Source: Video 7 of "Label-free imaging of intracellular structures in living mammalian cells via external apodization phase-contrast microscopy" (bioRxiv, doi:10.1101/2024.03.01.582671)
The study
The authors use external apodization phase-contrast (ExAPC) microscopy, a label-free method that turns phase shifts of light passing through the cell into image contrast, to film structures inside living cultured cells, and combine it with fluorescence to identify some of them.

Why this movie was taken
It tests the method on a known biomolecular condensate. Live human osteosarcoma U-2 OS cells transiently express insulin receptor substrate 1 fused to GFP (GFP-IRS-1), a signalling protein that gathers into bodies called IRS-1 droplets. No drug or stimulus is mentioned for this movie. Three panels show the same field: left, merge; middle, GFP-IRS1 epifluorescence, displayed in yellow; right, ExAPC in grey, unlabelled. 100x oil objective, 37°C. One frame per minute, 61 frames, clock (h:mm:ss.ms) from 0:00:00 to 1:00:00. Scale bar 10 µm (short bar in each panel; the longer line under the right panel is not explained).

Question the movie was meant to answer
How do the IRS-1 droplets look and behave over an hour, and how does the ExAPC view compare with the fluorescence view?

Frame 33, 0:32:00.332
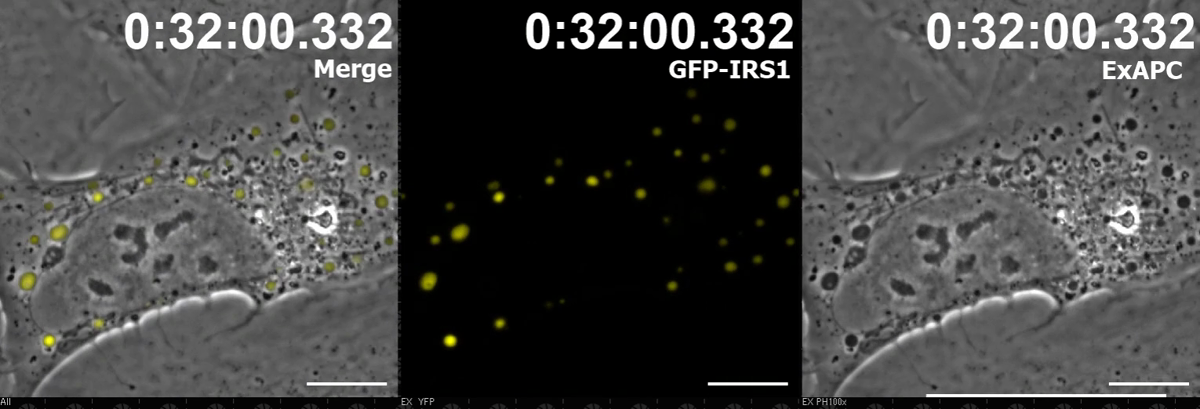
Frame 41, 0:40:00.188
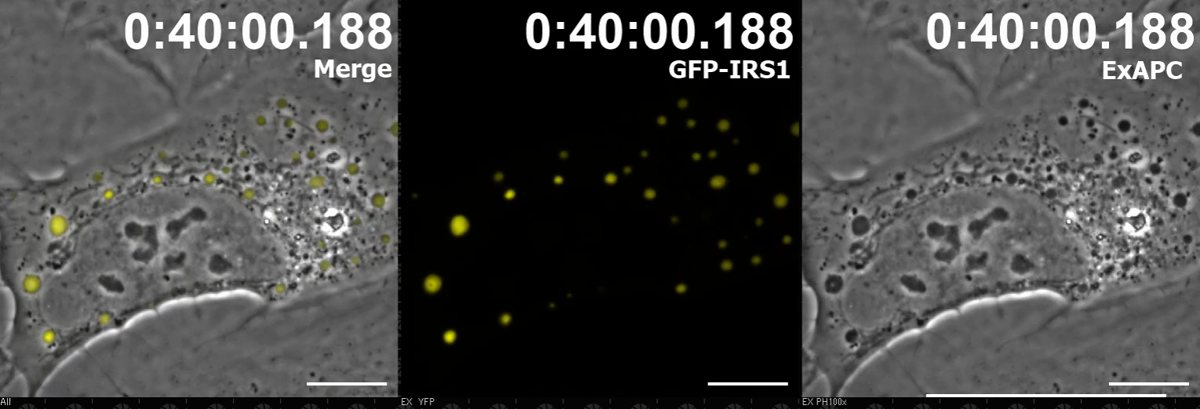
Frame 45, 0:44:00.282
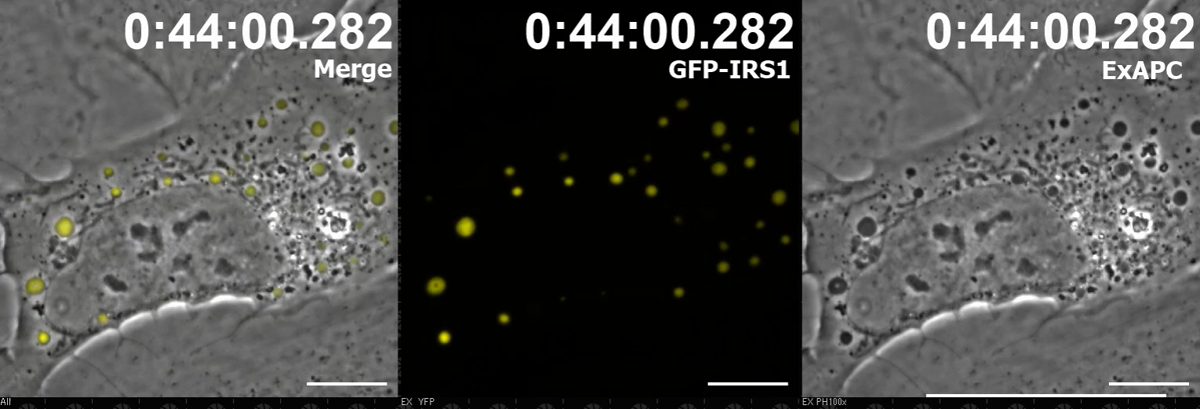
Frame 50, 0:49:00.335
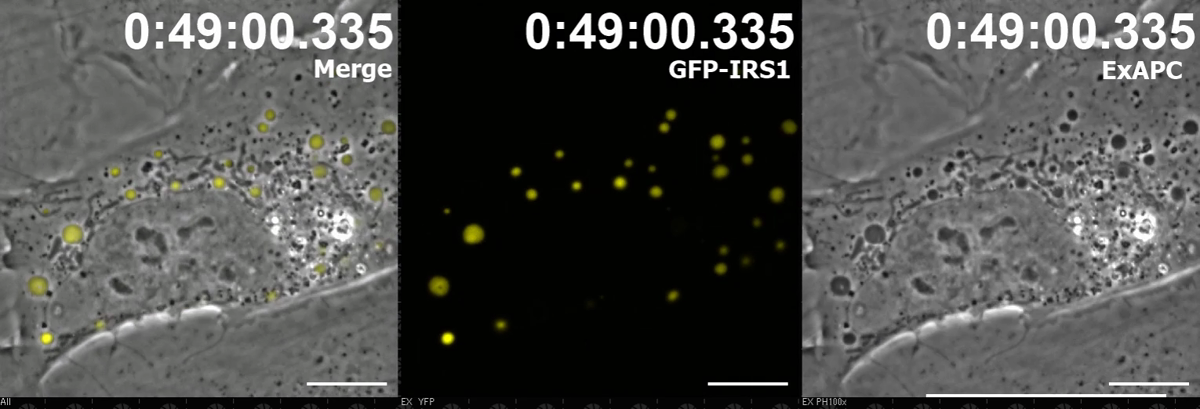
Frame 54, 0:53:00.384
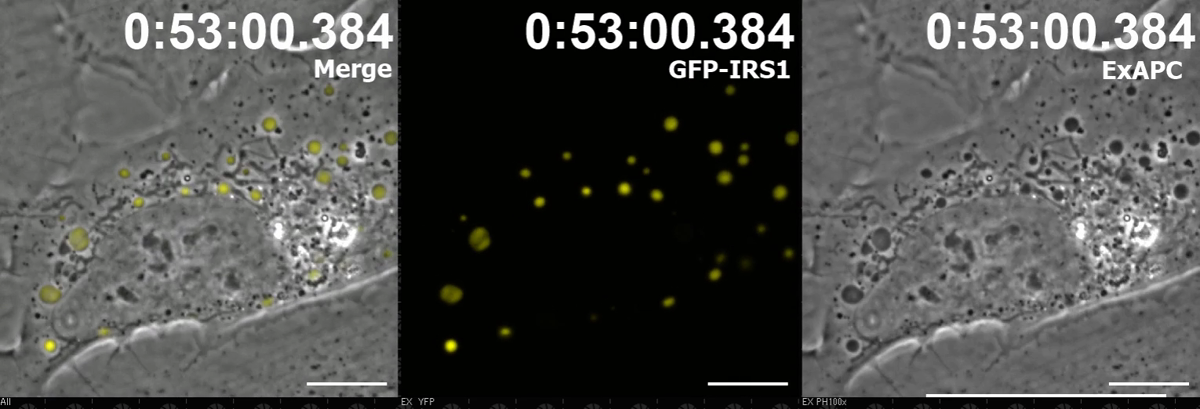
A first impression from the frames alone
One small pocket stays near the droplet's centre and travels with it for many minutes. Seen: this droplet shows several ill-defined pockets after its 18:00 fusion. In many sampled frames from about 32:00 to 51:00 it carries one small GFP-poor spot, often near the centre, while the droplet shifts and jostles. The spot is no longer clear at 53:00, when the droplet looks wider and dimmer. Inference: an organelle merely lying above or below should slide off, so co-movement favours something held inside, such as trapped dilute phase, a second condensed phase or an engulfed vesicle. Several pockets giving way to one could be coarsening inside the droplet. The notes record pockets but do not use their persistence to separate overlap from inclusion. Out-of-focus optics of a dense sphere could also give a central dim spot.

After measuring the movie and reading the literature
A long-lived speck rides with a protein droplet
In one living cell, a speck about half a micrometre wide and poor in the labelled signalling protein moved with one protein droplet for about 51 minutes, was still seen after the droplet merged with another, and then went out of view within a minute; what it is made of was not tested.

What was not tested comes first: there is no z-stack at the right time and no marker for membrane, lipid or cytosol. Whether the spot is fully enclosed, and what it contains, is inference. Everything below comes from one cell in one movie.

IRS-1 is an insulin-signalling scaffold that, when overexpressed, condenses into round liquid droplets. The first reader noticed a small GFP-poor spot staying in one droplet from about 32 to 51 minutes and suggested that it was held inside.

The spot is real and older than reported. It is visible from frame 1 to frame 52, and in the unlabelled ExAPC view it is a bright dot within the dark droplet. Trackers run per channel agree within 2 px in 47 of 48 shared frames, median 0.09 µm, against 0.38 µm after shuffling. GFP there is about 20% lower than at the same radius elsewhere, in 34 of 35 frames tested. An organelle simply lying over the droplet would not be expected to remove fluorescence (inference).

It does not behave like an optical dimple at the centre: it averaged half a radius off centre in frames 18-35 and came near the middle only later. While the droplet moved 2.6 µm in frames 37-52, the spot strayed 0.14 µm per axis relative to it. It was present before and after the single clear fusion, between frames 17 and 18, when summed GFP rose 1.8-fold. The trackers missed frames 19-20, where a mask-based method and the eye find it. No coarsening of several pockets is supported. A second large droplet carried a similar spot in frames 1-32: 32 of 32 pairs within 2 px, against 6 of 23 later.

Between frames 52 and 53 the spot goes out of view in both channels. The droplet's GFP sum also falls 17% and other droplets dim slightly, so a focus change is possible; the droplet recovers by frames 56-57 without the spot. Release, dissolution and a move out of focus all remain open.

The content is undecided. The lower spot is mostly between droplet and cytoplasm in brightness, like a trapped cytosol-like pocket, but exceeds cytoplasm in 7 of 50 frames. The upper droplet's brightest point exceeds its surround in 5 of 7 frames 24-30, which suits a vesicle or lipid droplet (compare Video 8).

The passages and figures examined report fusion and outside contacts, not inclusions. Voids in condensates are known for other proteins; earlier IRS-1 work explained hollow antibody staining by poor access. This is a new case of a known kind, in two droplets.

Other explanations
1. Organelle above or below, not held: about 12%. For: no z data, and 1-minute sampling. Against: GFP is reduced about 20% (34 of 35 frames) and it would have to follow the droplet for 52 frames. A body pressed into the upper or lower surface is not excluded and counts above as a pit. 2. Out-of-focus or lens effect of a dense sphere: about 5%. For: late on the spot is near-central (r/R 0.18). Against: r/R averages 0.52 in frames 18-35, it wanders, and late in the movie the similar-sized upper droplet shows no central spot. No focus series was available to test it. 3. Display, compression or panel artefact: about 3%. Against: two channels agree, no repeated frames (minimum difference 7.6), lower-droplet GFP peaks at 247 or less. Contrast scaling makes depths relative. 4. The loss as a move out of focus: open. For: at frame 53 droplet sumG falls 17% (29,678 to 24,738) and other droplets dim 147 to 137. Against: radius and mean recover by frame 56, sumG by 57, without the spot; but the spot alone may have moved in z.

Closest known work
Nearest for this protein, PMC9240053 (opened, passages): IRS-1 droplets fuse and are membraneless by CLEM; antibody-stained FLAG-IRS-1 looks hollow, attributed to poor antibody access, while GFP-IRS-1 looks solid. Nearest for the structure, PMC9908939 (opened, passages): trapped dilute droplets inside condensates; cites TDP-43 vacuoles, hollow germ granules and poly-rA condensates in cells. Left as new: a live, mobile GFP deficit in GFP-IRS-1 droplets (2 droplets, 1 cell), matched by a label-free channel and seen before and after 1 fusion. Others: PMC10394085 (opened, passages): ER surrounds IRS-1 droplets, endosomes and mitochondria attach; no internal inclusion in the passages read. PMC6191285 (opened, passages): hollow Oskar nuclear granules, and granule fusion in S2R+ cells; no tracked pocket in passages read. PMC10275875 (opened, passages): DNA-droplet vacuoles grow, then pop; in vitro, and growth was not measured here. PMC9655878 (opened, passages): GFP-free vacuoles between MxA condensates, not inside. PMC12914761 (opened, passages): the source paper. Schmidt & Rohatgi 2016 (TDP-43), cited in PMC9908939, was not found by search and not opened.

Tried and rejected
Measurements against or neutral: (1) Enclosed GFP minima by grey reconstruction: above 0.02 in 0 of 17, 1 of 18 and 11 of 17 lower-droplet frames (1-17, 18-35, 36-52), so it misses spots visible by eye; its zero in other droplets is not used as a control. (2) ExAPC brightness alone is weakly specific: 76 of 512 droplet-frames elsewhere in the cell also exceed 0.4, and only 2 of 17 lower-droplet frames 1-17 do. (3) Trackers missed frames 19-20, just after fusion. (4) At frame 36 the two channels' spots are 2.7 px apart, the one pair beyond 2 px. (5) The ExAPC mask failed at frame 38 and was displaced at some others. (6) After the loss, the ExAPC maximum detector still reports weak maxima in frames 53-58 (0.23-0.41), two in 55 and 57. (7) Lower spot brighter than cytoplasm in 7 of 50 frames, against a simple dilute pocket. Rejected: coarsening from several pockets; a second fusion at frame 36 (GFP sum unchanged, 32,574 to 30,882); a viscosity from the MSD, because rotation and localisation error were not separated.

